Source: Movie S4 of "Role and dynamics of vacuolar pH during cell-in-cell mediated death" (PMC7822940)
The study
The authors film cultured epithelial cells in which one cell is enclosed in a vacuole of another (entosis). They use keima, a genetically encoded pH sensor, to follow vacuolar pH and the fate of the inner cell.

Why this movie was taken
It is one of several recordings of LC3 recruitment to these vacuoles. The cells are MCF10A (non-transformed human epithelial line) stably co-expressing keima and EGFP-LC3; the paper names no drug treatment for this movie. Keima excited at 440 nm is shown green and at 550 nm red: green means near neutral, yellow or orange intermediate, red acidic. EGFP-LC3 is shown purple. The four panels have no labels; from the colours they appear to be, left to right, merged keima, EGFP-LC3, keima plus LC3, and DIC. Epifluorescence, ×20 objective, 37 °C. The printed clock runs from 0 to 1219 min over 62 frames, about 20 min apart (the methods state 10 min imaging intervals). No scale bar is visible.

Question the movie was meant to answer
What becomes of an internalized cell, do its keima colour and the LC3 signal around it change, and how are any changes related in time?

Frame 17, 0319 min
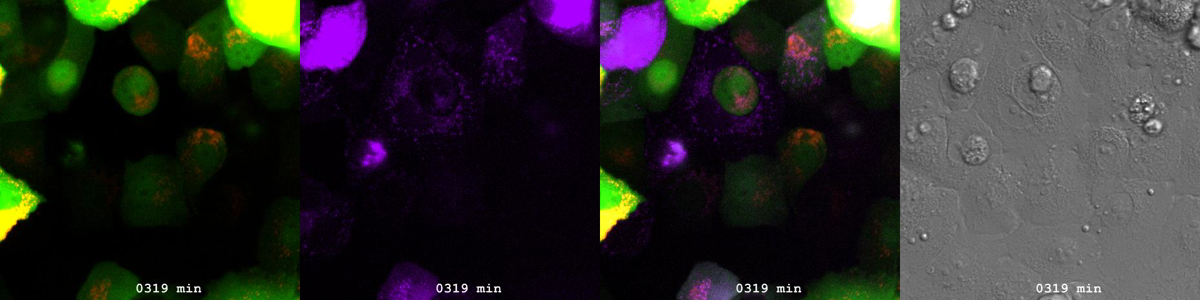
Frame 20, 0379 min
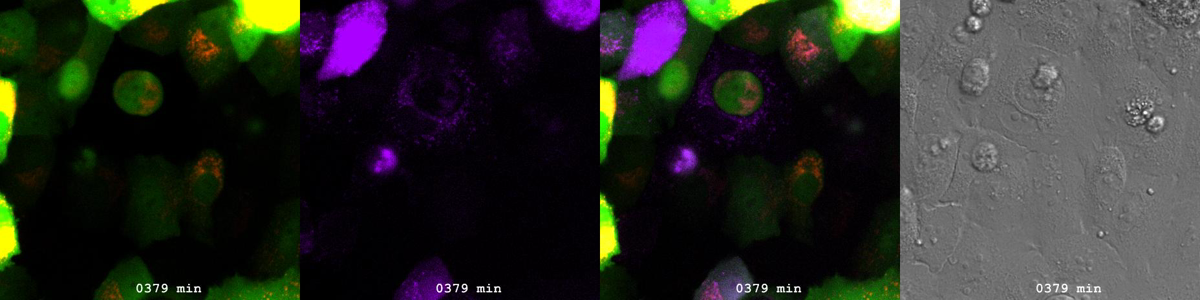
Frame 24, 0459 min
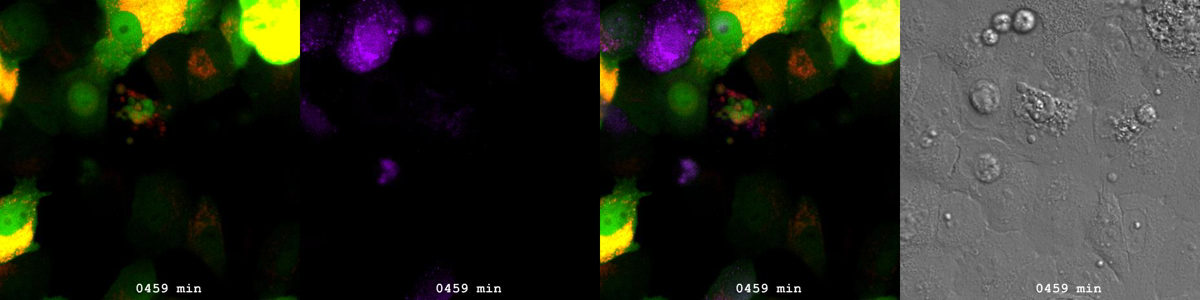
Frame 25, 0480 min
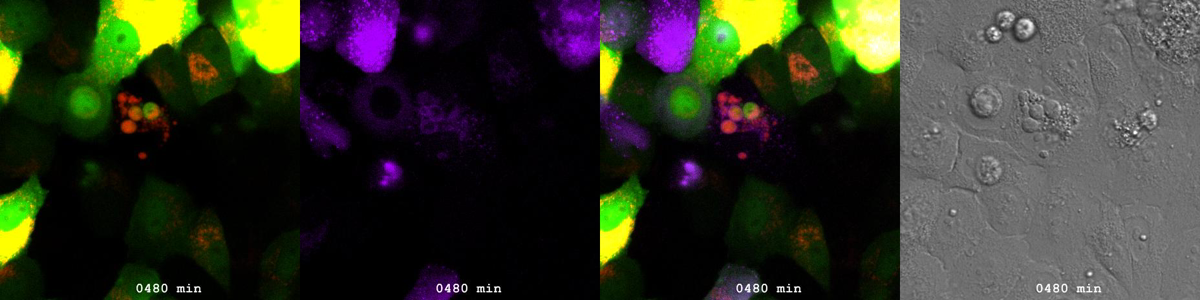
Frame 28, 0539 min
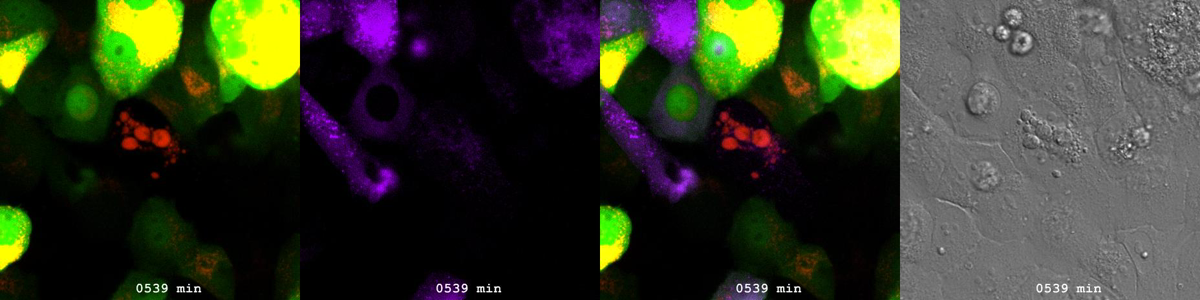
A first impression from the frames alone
The inner cell collapses and fragments while mostly near neutral; bulk acidification follows by about an hour or more. Seen: a broad near-neutral keima disc at 379 min becomes a small, bright, mostly near-neutral mass at 400 min, is broken into round pieces by 440 min, and most large pieces become acidic only at 480 min. DIC turns coarsely granular at the collapse. Established: entotic death is classically linked to lysosomal digestion, but inner cells can also die by apoptosis. Inference: here vacuolar acidification looks like disposal after death and not its cause. The shrinkage and round pieces resemble apoptosis. An alternative is that the cell lay on top, died by apoptosis, and its bodies were then engulfed one by one, which would explain separate vacuoles and brief LC3 as LC3-associated phagocytosis.

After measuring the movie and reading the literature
Swallowed cell breaks apart before it turns acidic
In the one cell filmed here, a cell living inside another shrank and broke into pieces while still near neutral, and most pieces turned acidic about an hour later; the paper already shows this event as its example of apoptosis followed by disposal.

What cannot be tested comes first. This movie has one fragmenting inner cell and no caspase, nuclear, membrane or lumen pH marker. Cell death by apoptosis is inferred from form, and cause from order.

The observation holds for that 1 cell. From about 260 to 379 min it is a round green disc inside a smooth circular outline, beside the host nucleus, with host LC3 dots excluded. Between 379 and 400 min its area falls from 1661 to 722 px; its mean ratio does not rise (0.53 to 0.49) and its 440 signal is kept. It is in round pieces by 440 min. The ratio climbs from 0.50 at 420 to 3.76 at 500 min. Small red dots appear 20-40 min after collapse, and the bulk follows at 60-100 min. Some bodies carry brief LC3 rings at 480-500 min.

The likeliest reading is apoptosis inside the vacuole, then host digestion of the bodies. The measured contrast is one cell in Movie S1, which reddened as a smooth round object. None of the other five movies shows a second fragmentation. Later uptake of bodies by the host is less likely but cannot be excluded without z-stacks.

One measurement went against me. The whole-cell ratio rose slowly before death, and I had put this down to a drift shared by neighbours. A tracked neighbour shows no steady rise, and over the last 80 min the field median was flat while the inner median rose from 0.40 to 0.47. That claim is withdrawn. The rise sits in the orange patch, not in the lower quartile of the cytosol, so lysosomes or focus may explain it, but mild acidification before death remains possible. This is what the paper states, and in its Fig 4D the pH at death is below that event's highest value in 8 of 8 events. So "disposal after death" fits the bulk acidification; "no part in the cause" is not shown.

The finding is in the source paper. Movie S4 is captioned as apoptosis followed by LC3, Figs 3G and 4B show this cell, Fig 4D plots LC3 at lower pH than death in 8 of 8 events, and Fig 6 draws the sequence. Blocking acidification or ATG5/7 shifts deaths to apoptosis. LC3 on vacuoles with apoptotic corpses is known elsewhere. Only the fine timing in one cell is left.

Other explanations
1. Cell on top, dying, its bodies engulfed one by one: about 10-12%. For: separate vacuoles, LC3 as in LC3-associated phagocytosis, inner cell out of focus until about 240 min. Against: enclosing outline and LC3-free zone for about 2 h, fragments within the host footprint. No z-stack; not excluded.
2. Mild vacuole acidification came first and helped trigger apoptosis: about 25-30% as a contributor, compatible with the main reading. For: whole-cell ratio up before death with no matching neighbour rise; paper's 8 of 8 and its text. Against: the cytosol's lower quartile stayed flat to 379 min; blocking acidification favours apoptosis. A growing or refocused lysosome patch would also raise the ratio.
3. Ordinary entotic (lysosomal) death: about 3%. Against: near neutral at collapse, then fragments.
4. Focus, saturation or display artefact: about 2% for the collapse (DIC changes in the same frame). Focus remains a real rival for the slow pre-death rise only.

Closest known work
Nearest: PMC7822940 (source; opened): same cell, same order, same conclusion. Left as new: only the fine timing in one cell.
PMC5813257 (opened at passages): GFP-LC3 on phagosomes holding apoptotic corpses in MEFs; corpses added from outside, no keima sequence.
PMC11024195 (opened at passages): ratiometric probe in the dying cell reports corpse acidification after uptake; not cell-in-cell.
PMC3824662 (abstract only): apoptotic cell-in-cell death of immune killer cells in tumour cells; granzyme B dependent.

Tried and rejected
Bystander drift as the explanation of the pre-death ratio rise: suggested by a check, contradicted by a check, withdrawn. Automatic body size against ratio (a check part B): merged neighbours, unused. Tracking after frame 26 in a check: lost the object. Early LC3 halo (60-240 min) as pre-death lipidation: broad, punctate host signal around a bulging cell, not a thin ring. Searches did not return the primary entosis/LC3 papers.

